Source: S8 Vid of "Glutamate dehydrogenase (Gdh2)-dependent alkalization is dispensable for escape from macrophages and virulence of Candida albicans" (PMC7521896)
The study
The authors test whether ammonia release by C. albicans through Gdh2 matters for the pH of macrophage phagosomes, for fungal growth form and survival inside macrophages, and for virulence. Wildtype and gdh2-/- cells are compared.

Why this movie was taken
It belongs to the phagosomal pH experiments. Wildtype C. albicans (PLC005), labelled with the pH-sensitive dye pHrodo Red and coated with anti-Candida antibody, are co-cultured with mouse RAW264.7 macrophages in HBSS (pH 7.4) at 37°C and 5% CO2. Single panel: DIC in grey with pHrodo overlaid in a rainbow intensity scale (apparently blue weak, through yellow and red to white strong). pHrodo fluoresces more brightly as its surroundings become more acidic; the macrophages are not dyed. Methods give 2 min between frames for time-lapse movies, 20X. Printed clocks run from 0 to 222 min; scale bar 10 µm. The fungus-to-macrophage ratio is not stated for this movie.

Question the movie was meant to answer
How do the pHrodo signal and the shape of wildtype fungal cells behave over time in co-culture with macrophages, and how do the two relate?

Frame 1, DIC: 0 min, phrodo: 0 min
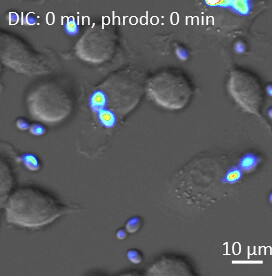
Two cell types meet here: RAW264.7 macrophages, which recognise antibody-coated targets through Fc receptors, and wildtype *Candida albicans*, a fungus that can switch from budding yeast to filamentous hyphae. Normally a macrophage wraps its membrane around an opsonised yeast, seals it into a phagosome, and acidifies that compartment by proton pumping and fusion with lysosomes. Because pHrodo sits on the fungus and brightens with acid, each yeast reports the pH around itself. The experiment asks whether that acidity persists as the fungus grows. In other work, the fungus catabolises amino acids and Gdh2 releases ammonia, which could neutralise the phagosome, but hyphal stretching or rupture could also raise its pH.

At time zero uptake has evidently begun. Yeast pairs lying within or against two spread macrophages, and a cluster on another at the field edge, are much brighter than most yeast lying free in the pH 7.4 medium, so they probably already occupy acidifying phagosomes. The free cells' weak signal gives the neutral baseline, although uneven dye loading may add variation. One yeast touching a macrophage process has intermediate, lopsided signal, and its enclosure is uncertain. All the fungi are ovoid yeast, several apparently mother–bud pairs, with no clear hyphae yet.

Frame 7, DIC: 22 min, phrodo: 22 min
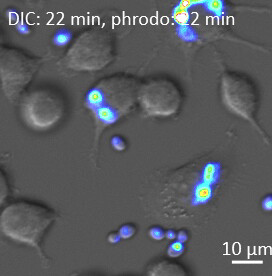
Acidification is holding in the two macrophages that can be followed. Both internal yeast pairs are still bright at 22 minutes, so proton pumping is probably keeping pace with any alkali the fungus releases, although the clock jumps from 8 to 20 minutes and nothing was recorded between. The pair in the flat, granular macrophage dims around 6–8 minutes and is bright again at 20, but the macrophage's own detail changes with it, so focus is likelier than a pH swing. That pair also turns within its host, while the central macrophage draws its broad lamella into a thin process. Another macrophage brings very bright fungi further into view.

Free yeasts drift in and out and mostly remain weak. One in a cluster that arrived during the gap, however, carries a bright patch with no visible host around it, so uneven dye loading probably matters and brightness alone does not prove engulfment. The lopsided yeast beside the macrophage process leaves that spot within two minutes, suggesting loose contact.

No hypha is evident. One internal fungus has a short pointed end, but it was already there at time zero and has not clearly lengthened.

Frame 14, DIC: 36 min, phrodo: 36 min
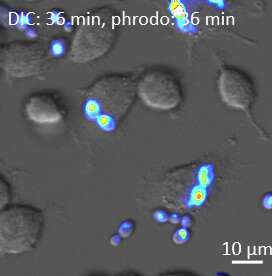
The phagosomes remain acidic: both internal yeast pairs keep bright cores through 36 minutes, with no sustained dimming that would suggest ammonia is overcoming proton pumping. No hypha is evident, and the pointed end noted earlier has not clearly lengthened. Because pHrodo was bound to the existing fungal wall, new growth would probably be poorly labelled, so an early germ tube must be sought in the DIC.

The macrophages are more active. The central one throws up a brief ruffle beside its yeasts around 32–34 minutes, and the smooth, rounded neighbour turns irregular between 30 and 32 minutes, probably ruffling or starting to spread. The four-yeast cluster moves about 5 µm to the flat macrophage's margin while a nearby free pair barely moves. Membrane retraction may be pulling it in, though drift is possible and no engulfment is seen.

Two yeasts between the upper macrophages show bright cores without clear enclosure, and one then leaves, which further weakens brightness as proof of uptake.

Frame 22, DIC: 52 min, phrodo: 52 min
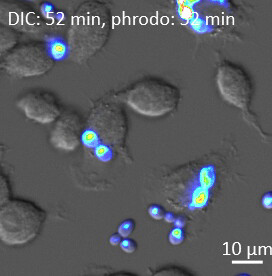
The phagosomes stay acidic while their hosts move. The central macrophage crawls about 10 µm in 16 minutes behind a lamella that spreads, retracts and spreads again, and its yeast pair travels with it at steady brightness. Being carried this way supports true internalisation. The flat macrophage's pair also stays bright, its pointed end no longer than before, and no hypha is evident.

The smooth, rounded macrophage becomes two similar, smaller bodies by 50–52 minutes, after one lobe appeared out of focus beside it. This was probably mitotic rounding and division, so I would revise my earlier reading of ruffling or spreading, though arrival of a second cell is possible.

Outside hosts, a very weak pair drifts past, and a yeast joining the free mother–bud pair arrives full-sized, so it is not a new bud. The four-yeast cluster remains unengulfed. A yeast between the upper macrophages brightens, but overlapping fungi could explain that as well as uptake.

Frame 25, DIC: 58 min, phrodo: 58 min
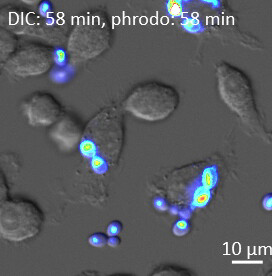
The flat macrophage may be starting to take hold of the four-yeast cluster. The cluster has moved about 3 µm toward it, its two small inner yeasts now meet or overlap the host's margin, and the macrophage's edge has pushed out beside the outermost yeast. This probably reflects Fc receptor-driven attachment, but none of the four has clearly brightened, so no sealed, acidified phagosome is evident. Drift remains possible: the free trio tumbles several micrometres over the same time, staying joined and mostly weak.

Both internalised pairs keep bright cores, one slightly brighter, so their phagosomes remain acidic. The central macrophage carries its pair another 3–4 µm behind a ruffling lamella. No hypha is evident.

The brightening between the upper macrophages was probably overlap, because it resolves into two yeasts swinging around each other, one moving out of focus. Of the two putative daughter macrophages, one has a ruffled edge while the other rises out of focus, so neither has yet spread flat.

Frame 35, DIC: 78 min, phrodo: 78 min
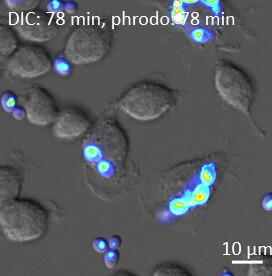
The flat macrophage now takes up at least one yeast of the four-cell cluster. Until 72 minutes the outermost yeast sits outside the margin with only a bright patch. By 74 minutes it has been drawn inward and brightened, and by 78 minutes it lies about 5 µm further in, bright across the whole cell, with the host's lamella spread beyond it. This sequence favours Fc receptor-driven engulfment and rapid acidification over drift, although nearby signal or refocusing may add to the brightness. Another yeast of the cluster lifts out of focus and stays weak, so it may be held in an open cup or still be outside. The two small inner ones can no longer be resolved.

The older internal pairs remain bright without visible hyphae, so the phagosomes stay acidic. The free trio remains weak.

Both putative daughter macrophages now settle into focus, consistent with spreading after division. A yeast pair newly beside one already carries a bright patch without visible enclosure.

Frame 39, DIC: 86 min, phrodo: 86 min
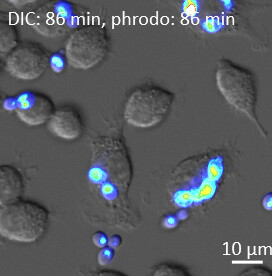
One putative daughter macrophage now seizes the yeast pair beside it. At 80 minutes it sends ragged projections to the fungi, at 82 it stretches toward them, and by 84–86 the larger yeast overlies the cell body, bright over more of its surface, while its small partner stays weak outside. This looks like Fc receptor-driven uptake in progress, but the larger yeast already had a bright patch and may still lie on top, so sealing is unproven.

The flat macrophage has only partly taken its cluster. A larger yeast and a small one, probably mother and bud, return to focus just beyond its dense body, still mostly weak, so the open-cup reading loses support. The newly engulfed yeast stays bright.

The central macrophage crawls about 7 µm, carrying its pair; its lamella advances toward the free trio while its rear remains tethered by thin fibres. Established phagosomes remain acidic, and no hypha is evident.

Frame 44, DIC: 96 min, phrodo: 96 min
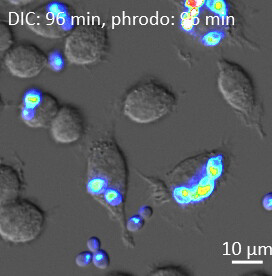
The flat macrophage loses the mother–bud pair it had failed to enclose. Until 94 minutes the pair tumbles in and out of focus at the host's edge, briefly looking brighter at 90 without staying so. By 96 it lies about 12 µm away, weak and intact, beside the central macrophage's process. The contact was therefore probably a loose tether rather than a phagocytic cup, and "partly taken" overstated the host's hold on this pair. The flat macrophage meanwhile extends a folded, pointed ruffle on that side.

The putative daughter macrophage holds its prey more firmly. By 88 minutes the pair has swung round, bringing the small yeast onto the cell margin, and the larger one's bright core persists. This suggests progressing uptake and acidification, though the larger yeast still projects beyond the margin, so sealing remains unproven.

The central macrophage narrows its broad lamella into a thin process as it carries its pair about 3 µm. Established phagosomes stay acidic, and no hypha is evident.

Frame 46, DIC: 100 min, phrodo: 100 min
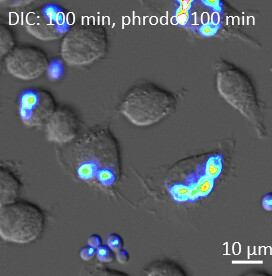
The central macrophage abandons its reach toward the free yeasts and reverses. Its thin process is gone by 98 minutes, and the cell body broadens and shifts about 6 µm the other way, toward the unladen putative daughter macrophage, where it spreads a new lamella by 100. The thin threads left near its former leading side are probably retraction fibres. Loss of adhesion and actomyosin contraction would explain such a quick withdrawal. Its yeast pair travels along still bright, so the phagosomes remain acidic through this change of shape.

The mother–bud pair does not follow the process, so it was not firmly held there. It turns over and by 100 minutes lies against the free trio, making a loose group of five. Its bright patch stays on the mother's bud-facing side as it turns, which favours uneven dye over local acidity.

The flat macrophage's folded ruffle flattens while its fungi stay bright. The daughter's prey still projects beyond its margin, and no hypha is evident.

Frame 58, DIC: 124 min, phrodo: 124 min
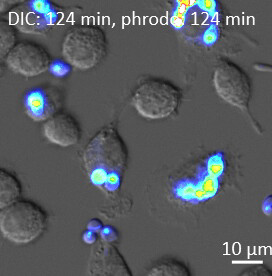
The first hypha appears, while the visible phagosomes remain acidic. From about 104 minutes a smooth, blunt, parallel-sided rod about 2 µm wide enters at the field edge, and its tip advances steadily until nearly 6 µm shows at 124, about 0.23 µm per minute. That pace and constant width fit growth at a hyphal tip, and the near-absence of pHrodo fits wall made after dyeing. A wider view of the same experiment places its base on a weak, unengulfed yeast pair, so it grows outside any phagosome.

Two of the five free yeasts separate by 104 minutes and are gone by 108. An incoming macrophage reaches the weak remaining trio, and from about 112 minutes a narrow, faintly labelled strand runs from one of these yeasts into it, probably a germ tube already being gripped. The central macrophage ruffles back toward them.

The laden daughter macrophage draws its pair into a compact, bright mass, which favours completing uptake, although the pair may be end-on. The central macrophage gains a faint intracellular haze from about 116 minutes, perhaps shed dye in acidic vesicles. Its older pair stays bright.

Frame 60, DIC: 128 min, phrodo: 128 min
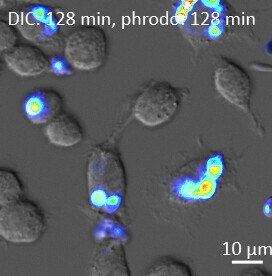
The central macrophage now drives its body toward the free trio, moving about 7 µm in 4 minutes and carrying its bright pair with it. Its front reaches the three yeasts by 126 minutes. Its rear stays joined by a stretching strand to the unladen putative daughter, probably adhesion between the cells or a retraction fibre. At 128 the trio sits between this macrophage and the incoming one and blurs out of focus, so membrane may be pushing it up or starting to enclose it. The narrow strand from one yeast into the incoming macrophage tilts as that yeast moves, as an attached germ tube would. The yeasts stay weak, so acidified uptake is not shown.

Established phagosomes remain acidic. One yeast in the flat macrophage gains a brighter core, though focus or overlap could explain this. The smaller fungus of the central pair carries a weakly labelled lobe, possibly newer wall or another yeast beneath it, without clear lengthening. The laden daughter's prey becomes round, probably end-on, and stays bright.

The free hypha's tip advances another micrometre, keeping its earlier pace of roughly a quarter of a micrometre per minute.

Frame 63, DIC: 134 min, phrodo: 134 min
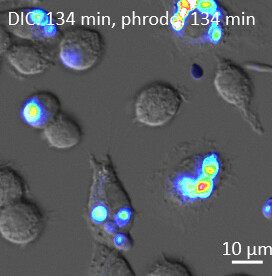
The central macrophage tears free of its neighbour and overruns the free yeasts. The strand to the unladen putative daughter thins to a thread by 132 minutes and is practically gone by 134, leaving a tapered rear as the body carries its bright pair another 5 µm. One of the trio now lies inside the macrophage's outline and another projects from its margin. Both stay weak, so phagocytosis is probably under way without proven sealing or acidification. The probable germ tube still runs on into the incoming macrophage, so the two hosts may hold opposite ends of one fungus. The third yeast is lost, perhaps the one that briefly appears beyond at 132.

The internal pair separates to about 8 µm, so these are probably unjoined cells, perhaps in separate phagosomes. The weak "lobe" now reads as the dimmer part of one ovoid yeast, not new growth.

One yeast in the flat macrophage keeps a brighter core, consistent with continued acidification. Between the upper macrophages, a yeast blurs and shifts onto the rounder one, so its dimming is probably defocus rather than alkalinisation.

The free hypha gains nearly 2 µm, in line with its earlier pace, and nears the spindle-shaped macrophage.

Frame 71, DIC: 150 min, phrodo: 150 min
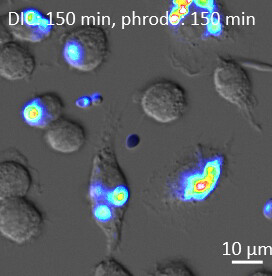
The central macrophage probably completes uptake of the yeast that projected from its margin. At 138 minutes a pale rod about 2 µm wide links the captured fungi to the incoming macrophage, the clearest view yet of the probable germ tube. By 140 the yeast appears drawn in between the older bright pair, by 144 one newly taken yeast has a brighter core, and by 148–150 that signal overlaps an older yeast. This order fits sealing followed by acidification within minutes, though overlap adds to the late signal. As the host backs away from the incoming macrophage, the rod comes to lie in its tapered tail, marked by a faint pHrodo streak. The other new yeast stays weak and blurred.

Older phagosomes remain acidic. In the flat macrophage, a narrow, blunt rod emerges from the fungal side at about 142 minutes and persists, its tip about 5 µm beyond the labelled fungi by 150. This is probably a first internal hypha, pushing out the host membrane while the fungi stay at full brightness; a stiff host process is less likely. The yeast on the rounder upper macrophage brightens again, supporting earlier defocus.

The free hypha slows to about 2 µm in 16 minutes as it meets the spindle-shaped macrophage.

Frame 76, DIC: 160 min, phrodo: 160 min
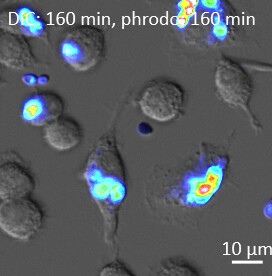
The flat macrophage's probable hypha keeps extending while its phagosomes stay acidic. The narrow rod's tip lies about 7 µm beyond the labelled fungi by 160 minutes, up from 5 at 150, and its blunt end and constant width suit a hypha better than a ruffle. A second, shorter blunt lobe, weakly labelled, now bulges from the end of the uppermost bright yeast, probably another outgrowth. The fungi's cores do not dim, so any ammonia released has not visibly overcome proton pumping.

The central macrophage is probably acidifying the second newly taken yeast. This signal gains a compact bright core by 154 minutes and keeps it through 160, which fits a late-sealing phagosome fusing with acidic vesicles, though sharper focus could contribute. The other internal yeasts gather from nearly 8 µm to about 5 µm between bright cores, probably squeezed by the narrowing host, and stay bright. The parallel-sided tail still probably carries the captured germ tube. At its other end the host draws out a thin process that apparently reaches the rounded neighbour by 160.

The laden daughter's prey stays bright, and free yeasts drift past, still weak. The free hypha's tip now overlies the spindle-shaped macrophage, so its growth cannot be judged.

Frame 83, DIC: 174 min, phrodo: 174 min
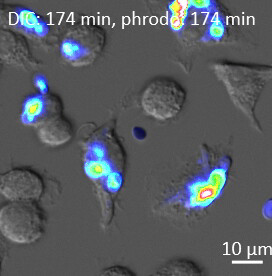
Phagosomes within the same macrophage now diverge slightly, though all stay acidic as hyphae probably form. In the flat macrophage, the narrow rod reaches about 8 µm beyond the labelled fungi and the second blunt lobe persists at the tip of the uppermost yeast. That yeast's core dims stepwise from about 164 minutes while its neighbour stays at maximum. A local pH rise around a growing fungus is possible, but tilting or focus could do the same. In the central macrophage, the gathered yeasts spread into a chain, one core brightening and the late-acidifying yeast keeping its signal. The host withdraws its thin process and raises a looped ruffle by 174; its straight tail still shows a faint pHrodo streak.

The laden daughter's prey again resolves into a bright yeast with a small, weaker partner at the margin, so the round shape was end-on. A drifting free pair touches this host by 170, then foreshortens and brightens, suggesting capture, although overlap contributes.

The spindle-shaped macrophage spreads into a triangle whose straight edge runs along the free hypha. It is probably engulfing the filament from the tip, advancing toward the yeasts at its base.

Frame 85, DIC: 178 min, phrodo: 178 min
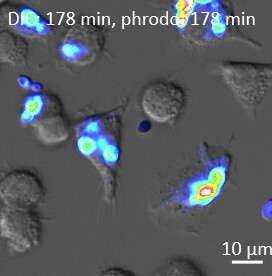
The central macrophage surges toward the two-lobed neighbour and carries its yeasts with it. Its front broadens by 176 minutes and nearly touches that neighbour, while its tapered rear is drawn up 8–9 µm by 178 and leaves fine retraction fibres, a pattern that fits actomyosin contraction. A faint pHrodo streak moves with the tail, as expected if the captured germ tube lies inside. The fungal chain opens into four separate bright bodies, matching the older pair plus the two later arrivals. One core loses its peak as the bodies spread, so its earlier brightening was probably overlap, and all four still appear acidic.

The drifting pair at the laden daughter corrects my last note. By 178 it lies flat, sharply outlined and weak, with its smaller cell next to the host, so its brightness came from being end-on and it is not captured in an acid phagosome. A loose tether is possible.

In the flat macrophage, the dimmed core drops no further, which weakens the case for progressive alkalinisation. Its narrow rod and blunt lobe hold their length over these 4 minutes, and a further narrow extension points the opposite way, perhaps a third hypha. The lower rounded macrophage turns ragged, probably ruffling.

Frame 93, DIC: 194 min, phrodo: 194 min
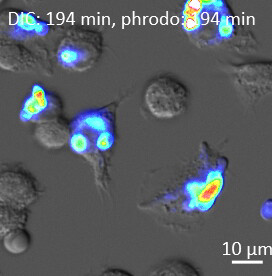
The laden daughter macrophage appears to capture the yeast pair it had only tethered. The pair pivots about its contact with this host until 192 minutes, still mostly weak, then by 194 it has been pulled about 4 µm onto the cell body. Its new bright peak lies beside the older prey's core and exceeds anything the pair showed when end-on. That fits Fc receptor-driven engulfment with very fast acidification, but overlap with the older prey could add signal, so sealing needs to be confirmed by persistence.

In the flat macrophage, three narrow outgrowths now radiate from the bright fungi. The first rod reaches about 9 µm beyond them, the blunt lobe persists, and the opposite extension shows a sharp, blunt tip at the host's far margin. Their straight sides and stability suit hyphae, so the fungi are probably filamenting inside acid phagosomes. Two cores become one elongated, slightly dimmer core, probably by turning, and remain acidic.

A nearly unlabelled yeast brushes past the central macrophage and drifts off, never held. Inside that host, the two dimmer fungi merge into one band, probably crowding, while the other two stay bright. A smooth, unlabelled sphere about 8 µm wide appears on the ragged lower macrophage by 192, possibly a membrane bleb signalling injury or an arriving cell.

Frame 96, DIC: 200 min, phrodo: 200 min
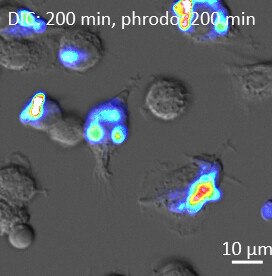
The laden daughter macrophage keeps its new prey, and the signal now passes the persistence test. The bright peak reaches saturation by 196 minutes and stays there through 200, on a pair that was weak until 192. This supports Fc receptor-driven engulfment followed by acidification within minutes. The saturated zone later stretches over the older prey's position, so overlap still adds to it and hides how acidic each phagosome is.

The flat macrophage probably bends one of its hyphae. The narrow rod that had stood out from its margin swings over from 196 minutes and by 200 lies sharply angled back across the cell, while the host edge draws in and leaves thin fibres. In other work macrophages, including RAW264.7 cells, fold engulfed hyphae with actomyosin force [PMC8053999]. The opposite extension stays straight, and the fungi rearrange but stay bright, so the bending does not visibly cost the phagosomes their acidity.

The central macrophage moves about 5 µm away from the laden daughter, and the fungus-free cell between them, probably the sister daughter, elongates as it follows, suggesting adhesion. The central cell carries two steady cores and the dimmer band along, all still acidic. The smooth sphere remains attached at unchanged size, which argues against a short-lived bleb but not against injury or an arriving cell.

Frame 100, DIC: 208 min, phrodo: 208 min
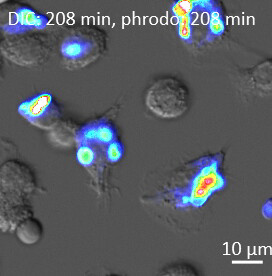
The central macrophage reverses again, retreating about 8 µm along its tapered tail. More than half of that comes between 206 and 208 minutes, as the process it had extended the other way thins to fine fibres. Slow build-up followed by sudden movement fits adhesions failing under actomyosin tension. Its dimmer fungal band opens into two bodies, one with a clearer core, so the band was crowding or overlap. All four fungi stay bright through the lurch, so their phagosomes are probably intact and acidic. The probable sister daughter shortens but still touches both neighbours.

In the laden daughter, the saturated zone turns as one elongated unit while a weaker lobe projects beside it. Saturation now lasts 12 minutes, strengthening the case for engulfment and acidification, although overlap still hides each phagosome's pH.

In the flat macrophage, the bent rod can no longer be told apart from the straightened upper margin, so the hypha is probably pressed along it inside the cell. The opposite extension keeps its blunt tip. The elongated core splits again into two peaks, supporting turning over alkalinisation, and both stay strongly acidic. The smooth sphere shifts about 3 µm with its ragged host, so it is firmly attached.

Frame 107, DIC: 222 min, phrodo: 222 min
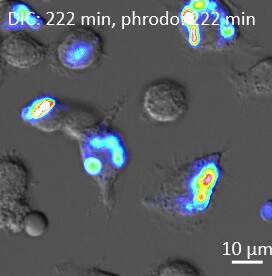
The phagosomes stay acidic to the end, although some of their fungi have probably begun to filament. The flat macrophage keeps two bright cores in a row, with a blunt lobe at one end of the fungal mass and a narrow, blunt-tipped extension at the other; the outgrowth it bent earlier remains hidden along its margin. In the laden daughter, the saturated signal has now lasted 26 minutes and the weaker partner draws in alongside it, consistent with lasting engulfment.

The central macrophage has stopped lurching; its tail gathers into a single taper while three of its fungi crowd into an arch. One of these loses its brighter core by 212 minutes and does not regain it, while the fourth stays steady. A modest local pH rise is possible, but turning or focus could explain it. The rounded upper macrophage's signal also weakens and spreads, probably through defocus as its host rounds up. The probable sister daughter broadens and lifts between its neighbours, and the smooth sphere persists.

Over 222 minutes I see no sustained alkalinisation, even in the macrophage with the clearest probable hyphae. Early filamentation and acidity therefore coincide here, so hyphae probably do not need a neutralised phagosome to start, but what Gdh2 contributes cannot be judged.

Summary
RAW264.7 macrophages bind antibody-coated *Candida albicans*, probably through Fc receptors, enclose the yeasts and acidify the phagosomes, so pHrodo brightens. At 0 min several yeasts are already bright in or against macrophages, while most free yeasts are weak. The older pairs stay bright as their hosts crawl, ruffle and retract. One rounded macrophage probably divides around 50–52 min.

Later captures suggest the sequence. The flat macrophage draws in and brightens a yeast at 72–78 min, but loses a loosely tethered mother–bud pair by 96. The central macrophage overruns free yeasts by 134, one probably already bearing a germ tube, and probably acidifies two by 144–160. A putative daughter takes up one pair from 84 and captures another at 192–194, reaching saturation by 196 that lasts to 222.

Hyphae appear outside and, probably, inside. A free hypha grows into the field from 104 min and a macrophage spreads along it by 174. From about 142 min, narrow blunt outgrowths extend from the flat macrophage's bright fungi; the host bends one at 196–200. No sustained loss of acidity follows.

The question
The movie largely answers it. pHrodo is low on most free yeasts, rises around uptake, and stays high in followed macrophages. In the flat macrophage, probable hyphae form while the fungal bodies keep their strongest signal, for about 80 minutes, so filamentation probably starts and proceeds in an acid phagosome without prior neutralisation. This agrees with ratiometric work in which hyphae begin in acidic phagosomes and alkalinisation follows later growth [PMC6134096], and sits less easily with neutralisation as the trigger [PMC3953444]. Limits are that pHrodo marks the original wall, not the new tip; overlap, saturation and overlay blur pH comparisons; and the outgrowths are identified by shape, so a stiff host process is not fully excluded. Many internal yeasts show no visible hypha. With no gdh2-/- cells here, the movie alone says nothing about Gdh2, although the companion gdh2-/- movie shows similar outgrowths from macrophages with bright fungi.

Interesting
1. *Slower, bent hyphae inside.* The free hypha's tip advances about 0.24 µm per minute before meeting a macrophage; the clearest internal rod gains only about 0.08 µm per minute from 150 to 194, then is bent against its host. Other work reports slower hyphal growth after uptake and folding by macrophages [PMC8053999]. Confinement, acidity or starvation could each slow it; the cause is a guess. I am confident of the free hypha, moderately of the internal one. Test with a fresh wall stain, an actin reporter, and bafilomycin to separate pH from confinement.

2. *Signal away from the yeasts.* Weak pHrodo haze appears in the central macrophage from about 116 min and lies beside the flat macrophage's yeasts at 222. Vesicles may carry shed wall or dye from phagosomes, and near the flat macrophage's fungi some of it may follow the new hyphae. I am moderately unsure, since out-of-focus light contributes. Test with confocal imaging, a pH-insensitive wall label and LAMP1.

3. *Contact before capture.* One pair stays tethered and mostly weak from about 170 to 192, then is pulled in and brightens within minutes. Engulfment, rather than acidification, may be the slow step. I am moderately confident in the order, less in the speed, because of overlap. Test with membrane and actin reporters, an outside-only stain, Fc receptor blockade and bafilomycin.

